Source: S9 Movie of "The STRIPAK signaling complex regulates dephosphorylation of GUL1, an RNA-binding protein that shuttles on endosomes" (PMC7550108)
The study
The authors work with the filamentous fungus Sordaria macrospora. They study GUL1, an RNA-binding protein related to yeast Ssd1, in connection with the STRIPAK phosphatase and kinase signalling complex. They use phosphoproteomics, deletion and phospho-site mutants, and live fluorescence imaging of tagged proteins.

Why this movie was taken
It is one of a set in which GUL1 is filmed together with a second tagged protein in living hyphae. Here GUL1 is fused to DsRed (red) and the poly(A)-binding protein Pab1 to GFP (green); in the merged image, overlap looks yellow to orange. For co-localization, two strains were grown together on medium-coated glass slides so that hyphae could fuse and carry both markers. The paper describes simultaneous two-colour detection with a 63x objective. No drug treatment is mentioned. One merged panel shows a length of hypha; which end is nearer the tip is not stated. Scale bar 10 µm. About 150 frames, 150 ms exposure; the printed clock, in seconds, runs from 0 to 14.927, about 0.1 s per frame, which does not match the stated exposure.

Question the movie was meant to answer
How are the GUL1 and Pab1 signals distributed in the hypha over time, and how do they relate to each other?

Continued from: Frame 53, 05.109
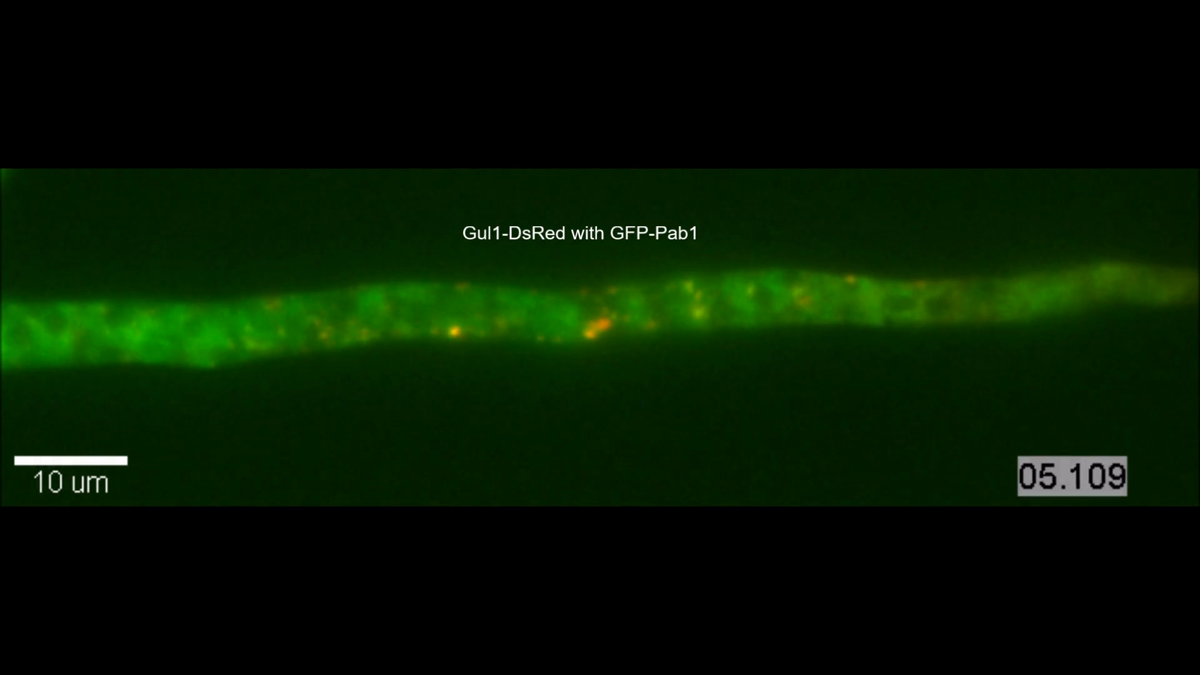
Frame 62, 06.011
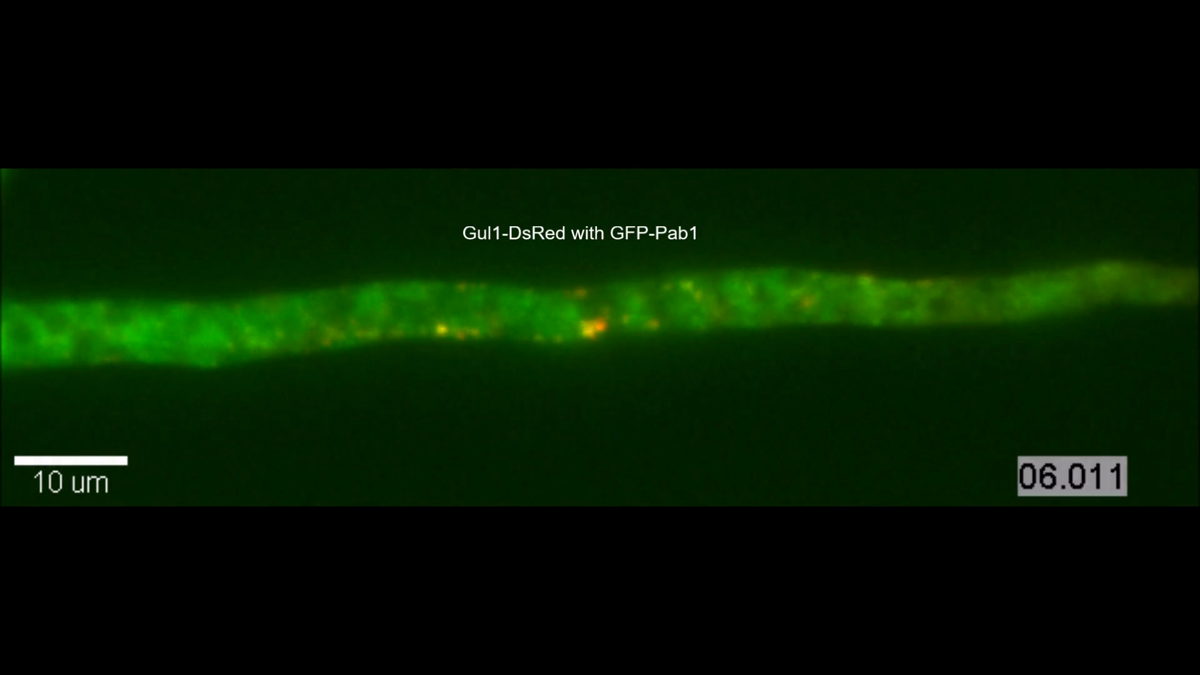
The hypha carries a GUL1 spot right across the gap. The spot at the upper edge runs about 2.8 µm in 0.9 s, close to 3 µm/s, passes over the joint mass to the far side of the gap, and slows there beside a faint fixed spot. The gap is thus open to traffic along the cell edge even while the mass occupies its lower part, so a closed septum is very unlikely, though a pore or a large organelle that leaves a lane free is not.

The second traveller, which had reversed and then stopped, moves about 1.4 µm away from the cluster's side, showing that a waiting cargo can be mobilised again. The bright edge particle across the gap speeds up from about 0.9 to 1.4 µm/s, going the other way. Its Pab1 signal strengthens while its GUL1 signal does not, so it now looks mixed; Pab1-bearing material may have joined it, but focus could contribute. The Pab1-poor spaces hold their positions, so flow again cannot explain both.

The joint mass shifts only a few tenths of a micrometre and becomes more compact and lobed. Nearly a second of further contact favours a shared docking site over chance passage, though fusion is not shown. One lobe is GUL1-dominated and another mixed, so the parts probably keep separate compositions.

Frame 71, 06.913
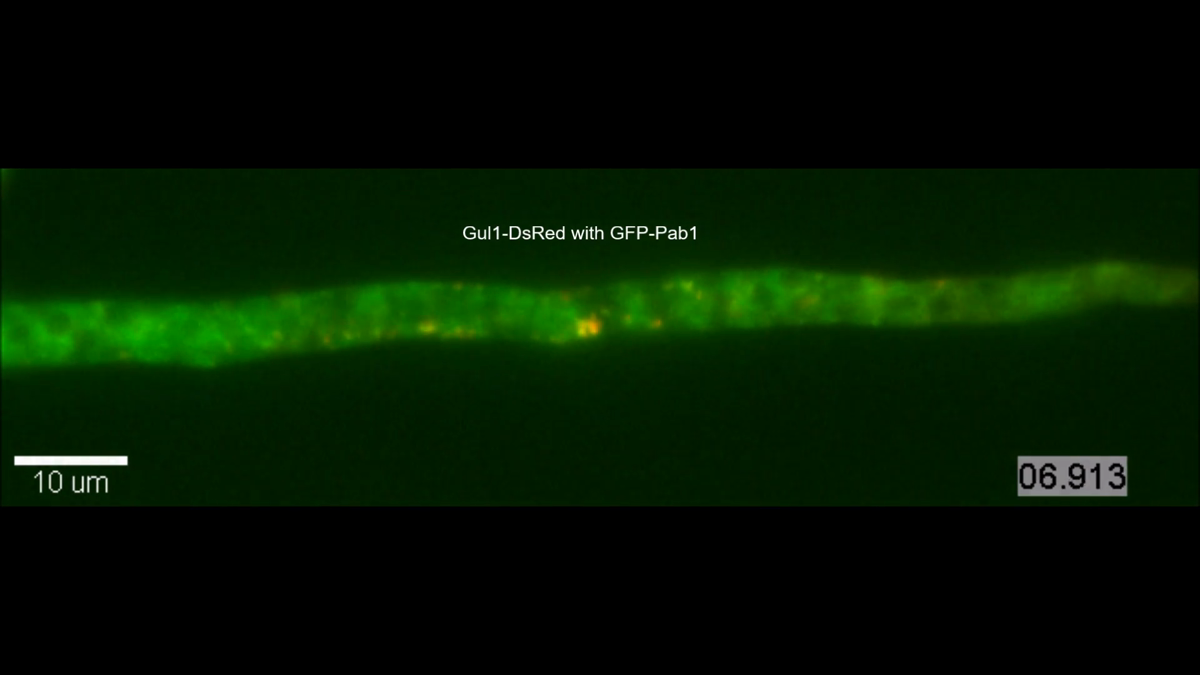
The hypha keeps the edge particle across the gap moving: it travels about 1.2 µm farther from the joint mass in 0.9 s, a fairly even 1.3 to 1.4 µm/s. With its earlier start, this makes a sustained run, strengthening the case that a waiting cargo engaged a motor. The particle also dims and stretches along the hypha, perhaps because it contains several units pulled at different rates, though leaving focus could do the same.

The joint mass creeps only about 0.5 µm in the same direction and stays compact, so it still looks docked or held by balanced forces. Its GUL1-dominated lobe gives way to a more mixed signal. Pab1 recruitment is possible, but rotation or overlap of differently composed bodies is simpler. The mixed pair beside it and the Pab1-poor spaces hardly shift, so local transport, not flow, again explains the motion.

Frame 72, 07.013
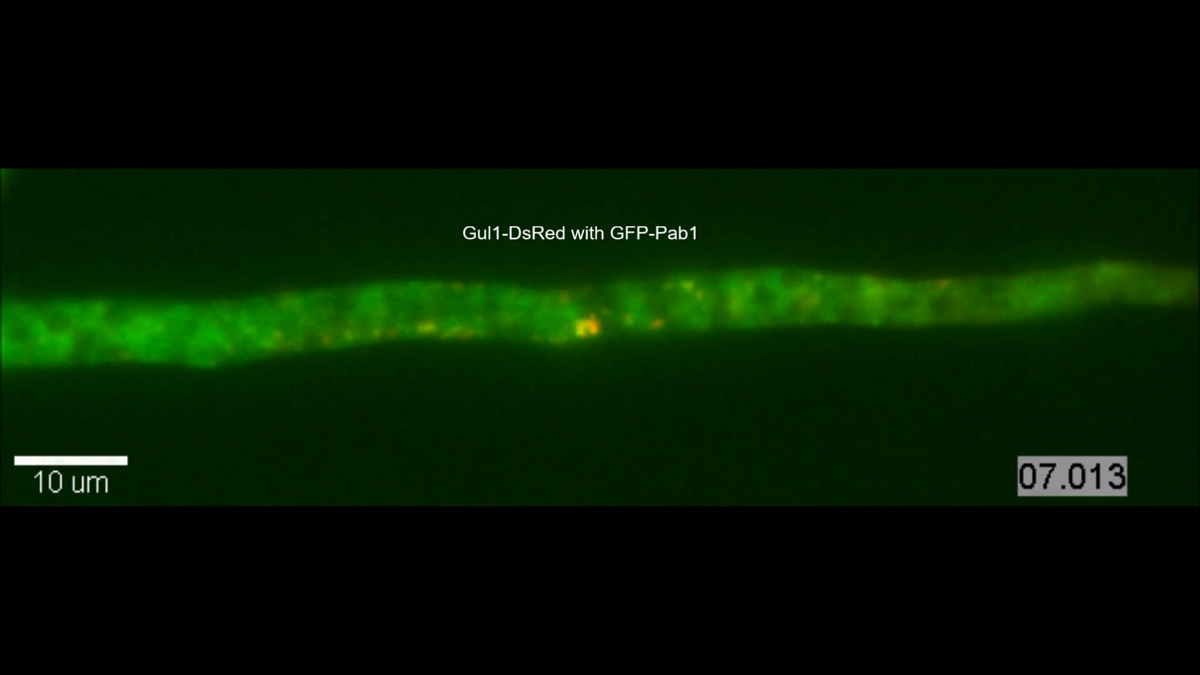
The hypha shows no clear rearrangement in this 0.1 s. A carrier running at 2 µm/s would advance only about 0.2 µm in that time, close to the limit of what can be followed here, so this stillness cannot tell a pause from continued slow transport.

The joint mass stays in the gap, compact and still mixed in GUL1 and Pab1 signal. The mixed pair beside it also keeps its place, which adds only slightly to the case for docking. The edge GUL1 particle across the gap remains drawn out along the hypha, so its stretched form is not a single-frame flicker, but whether it holds several units is still unknown. Diffuse Pab1 and the Pab1-poor rounded spaces keep their pattern, giving no sign of bulk flow, and the overlap of the two proteins remains partial: shared in some bodies, while other particles stay GUL1-dominated.

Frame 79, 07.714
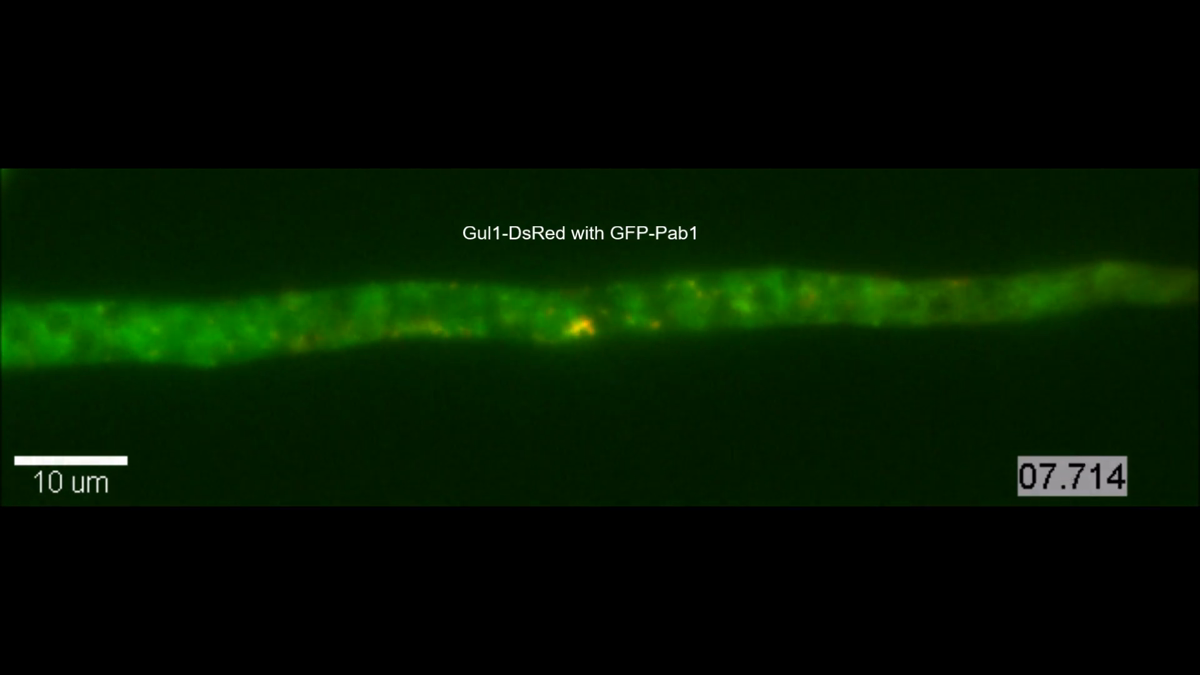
The hypha keeps transporting individual particles while the joint mass stays near the gap. Far beyond the edge particle, in the stretch rich in diffuse Pab1, a faint spot near the cell edge travels roughly 2.5 µm toward the mass in 0.7 s, then slows. About 30 µm from the mass on the other side, a GUL1-rich edge spot moves about 1.2 µm farther away, close to 2 µm/s. Pab1-poor spaces near the first spot shift far less, so selective motor transport again fits better than flow. The first spot's signal goes from GUL1-dominated to mixed as it enters Pab1-rich cytoplasm, so background overlap is simpler than Pab1 loading.

The joint mass creeps about 0.4 µm the same way as before and opens into an arch, while staying strongly mixed. It is probably several tethered bodies under uneven pull rather than one rigid aggregate. The stretched edge particle fades into a weak streak, by dispersing or leaving focus.

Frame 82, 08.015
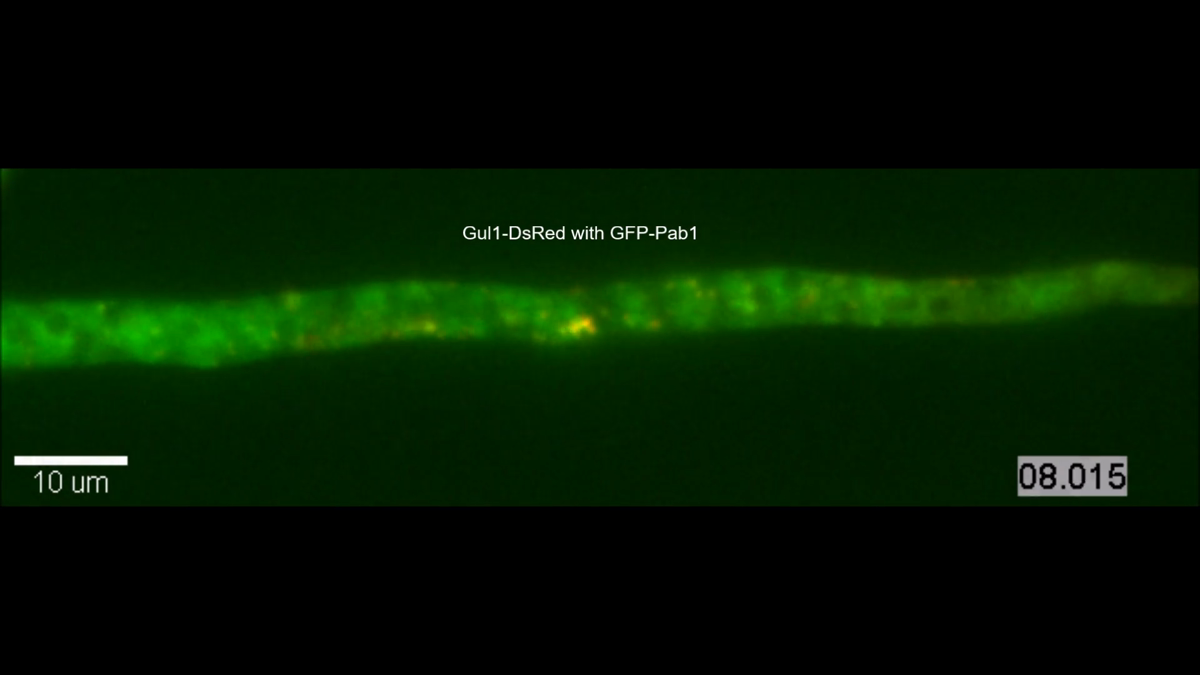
The hypha begins to draw an arm out of the joint mass rather than carrying any clear particle far. Most of the mass keeps its arch, but its end on the side away from the gap stretches outward by roughly half a micrometre, and by the end of this 0.3 s a small bud there is almost separate. The bud carries clear Pab1 signal with GUL1. Stretching from one end while the rest holds still fits several bodies tethered at one site and pulled unevenly, although small focus changes could mimic part of it.

Across the gap, the weak edge streak regains a brighter mixed spot at its end nearer the mass. That makes permanent dispersal of the GUL1 particle less likely than regrouping or a brief loss of focus, but the spot's identity is uncertain. The mixed pair by the mass stays put, as do the small mixed spots in the Pab1-rich stretch. The rounded Pab1-poor space among them is also still, so there is no sign of bulk flow, and the overlap remains partial.

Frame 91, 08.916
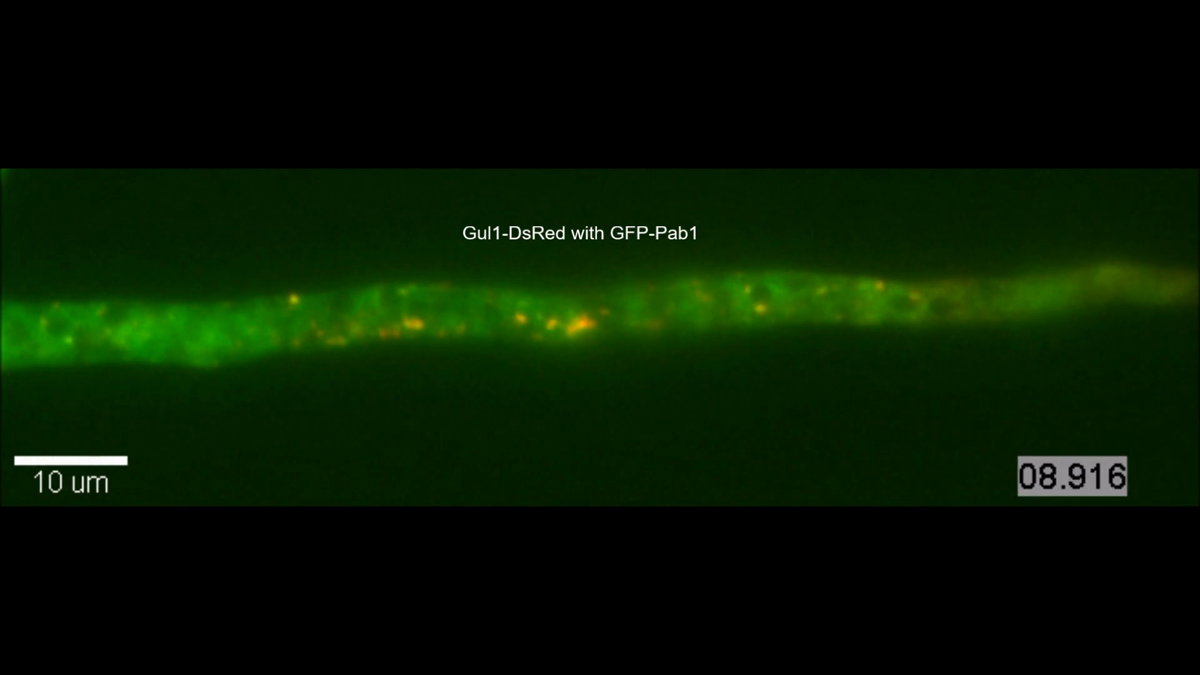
The hypha detaches the arm of the joint mass as a separate mixed body. It pulls clear by about 8.4 s and moves away from the gap at roughly 1.2 µm/s, ending about 2.5 µm from the mass, which stays in place. A further mixed spot beyond it drifts about 1 µm toward the mass. Opposite movements beside a fixed body again point to individually driven or tethered parts rather than flow, and show that the mass can lose pieces.

Many more distinct GUL1 particles also appear along some 50 µm from about 0.3 s onward, but the hypha has probably not assembled them. DsRed rises by half to twofold along the whole hypha, including its diffuse signal, while diffuse Pab1 falls by only a few per cent and its fine pattern changes slightly. A recording-wide DsRed change together with a small focus shift explains this best. Earlier fading and colour balance are therefore weak evidence of dispersal or Pab1 exchange, and spots that now look GUL1-dominated need not have changed composition.

A bright particle about 14 µm away shifts roughly 0.8 µm farther from the mass, mostly near the end, so a short motor-driven run is possible. Many spots still carry mixed signal, leaving the overlap partial.

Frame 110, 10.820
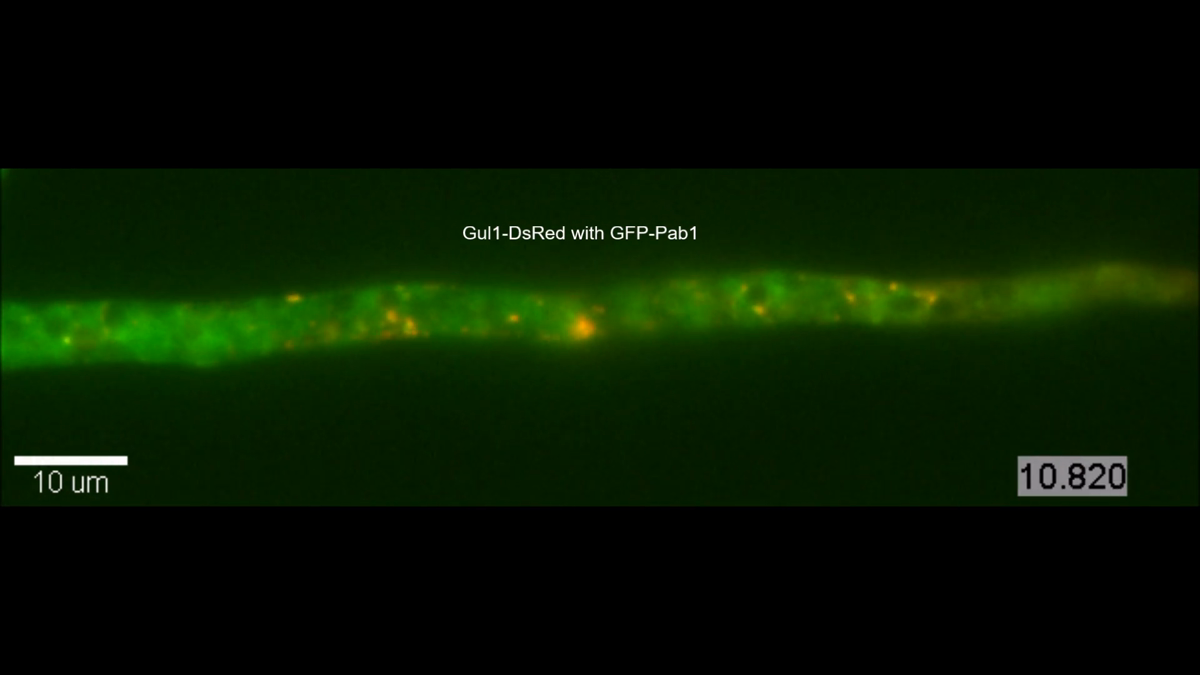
The hypha draws the body that had just left the joint mass back into it. The detached mixed body, about 2.5 µm away, reverses and is linked to the mass by 0.3 s, forming a chain nearly 4 µm long. The chain's far end then pulls in at about 1.5 µm/s while the end at the gap stays put, leaving a rounded mass about 2 µm across. Leaving and returning to the same place suggests that the body stayed tethered, with motors or linked organelles probably pulling it out and reeling it in. The growing halo means part of the mass may have swung into depth, so fusion is not shown. It remains mixed, with strong GUL1.

The neighbouring mixed spot moves about 0.6 µm the other way, mostly late, so this is not general flow toward the mass. About 30 µm beyond the gap, two GUL1-rich spots each move 1 to 1.6 µm farther away, and a Pab1-rich spot leaves the first and runs about 2.5 µm along the edge of a Pab1-poor space toward the second, nearly reaching it. Particles of different GUL1 and Pab1 content thus travel along the same route.

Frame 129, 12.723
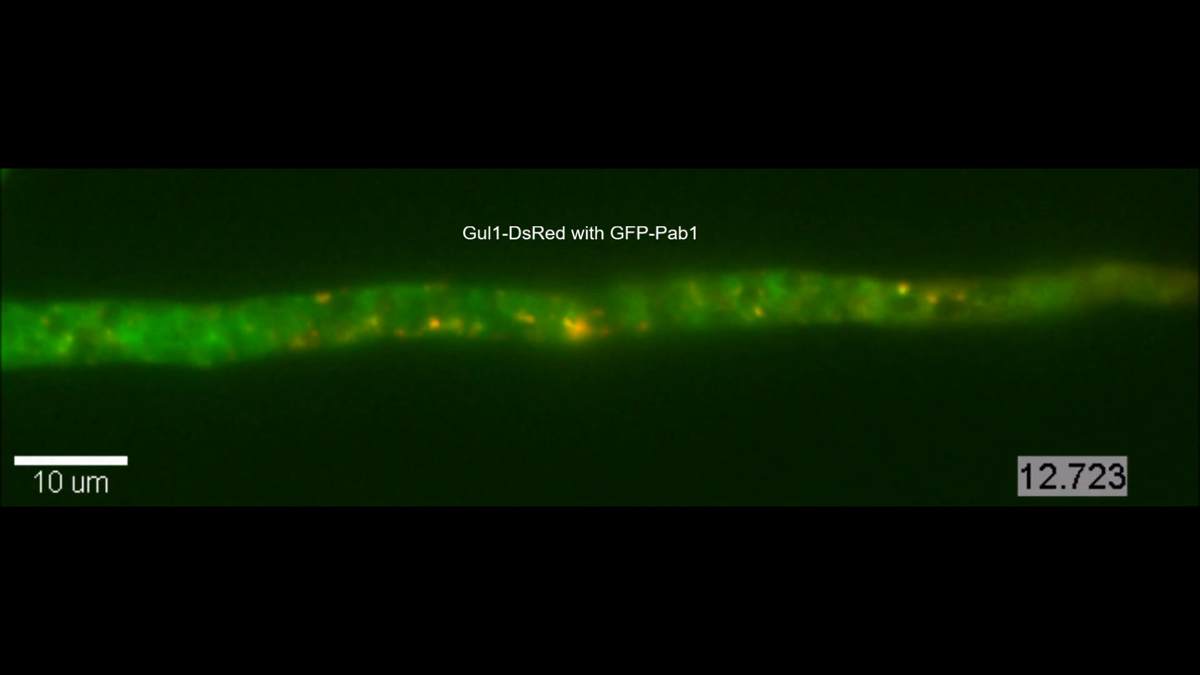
The hypha splits one group of mixed particles while carrying others along the same stretch. On the side of the joint mass where the neighbouring mixed spot lies, a loose group about 15 µm away separates: one part moves about 2 µm toward the mass and the other about 1.5 µm away, both averaging roughly 1 µm/s. An edge particle about 26 µm away barely moves until 11.7 s, then runs nearly 2 µm toward the mass at about 2.5 µm/s and pauses. Opposite directions and delayed starts again point to individually controlled motors, not flow. The neighbouring mixed spot drifts about 1 µm toward the mass, reversing its earlier move.

The joint mass keeps its site but alternates between compact and arm-bearing forms, ending irregular. The single rounded body of the last note was therefore a temporary state, supporting tethered, rearranging bodies rather than fusion. Many moving spots keep both signals, which fits shared transport of GUL1 and Pab1, although diffuse Pab1 and overlap in depth still leave this unproven.

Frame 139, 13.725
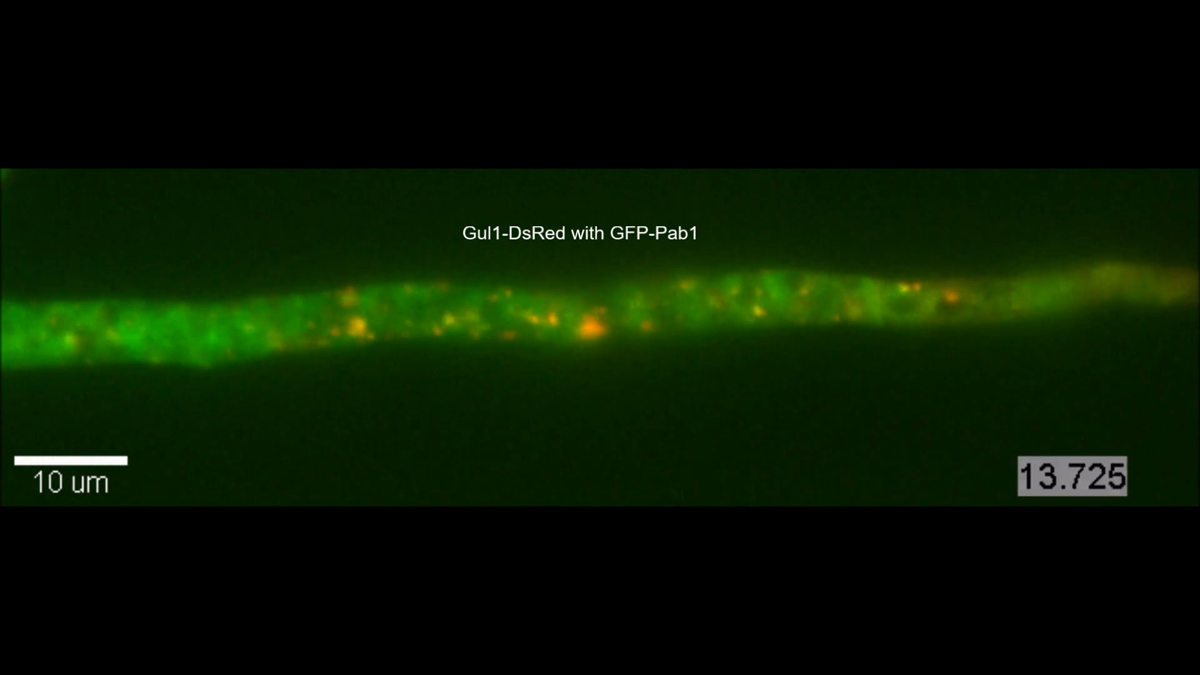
The hypha releases part of the joint mass as a separate particle. The mixed arm on the side away from the gap pulls free within about 0.3 s and moves about 1.3 µm toward the neighbouring mixed spot, mostly in the first 0.7 s at 1.5 to 2 µm/s, then nearly stops beside it. The mass shifts steadily about 1 µm the opposite way and rounds up, while a faint spot just past it stays put. Opposite motion past a fixed neighbour suggests that motors or organelles pull the parts apart, so the mass behaves as separable bodies at a movable site rather than a rigidly anchored one.

The remaining mass looks more GUL1-dominated because its Pab1 signal falls while its GUL1 signal holds, probably because the more mixed arm has left. Bleaching is not the cause, since diffuse Pab1 stays as bright as before, but a change of depth could contribute.

About 20 µm away, a mixed spot drifts about 1.3 µm farther from the mass and brightens, while another moves about 1 µm toward it, so transport remains two-way and overlap partial.

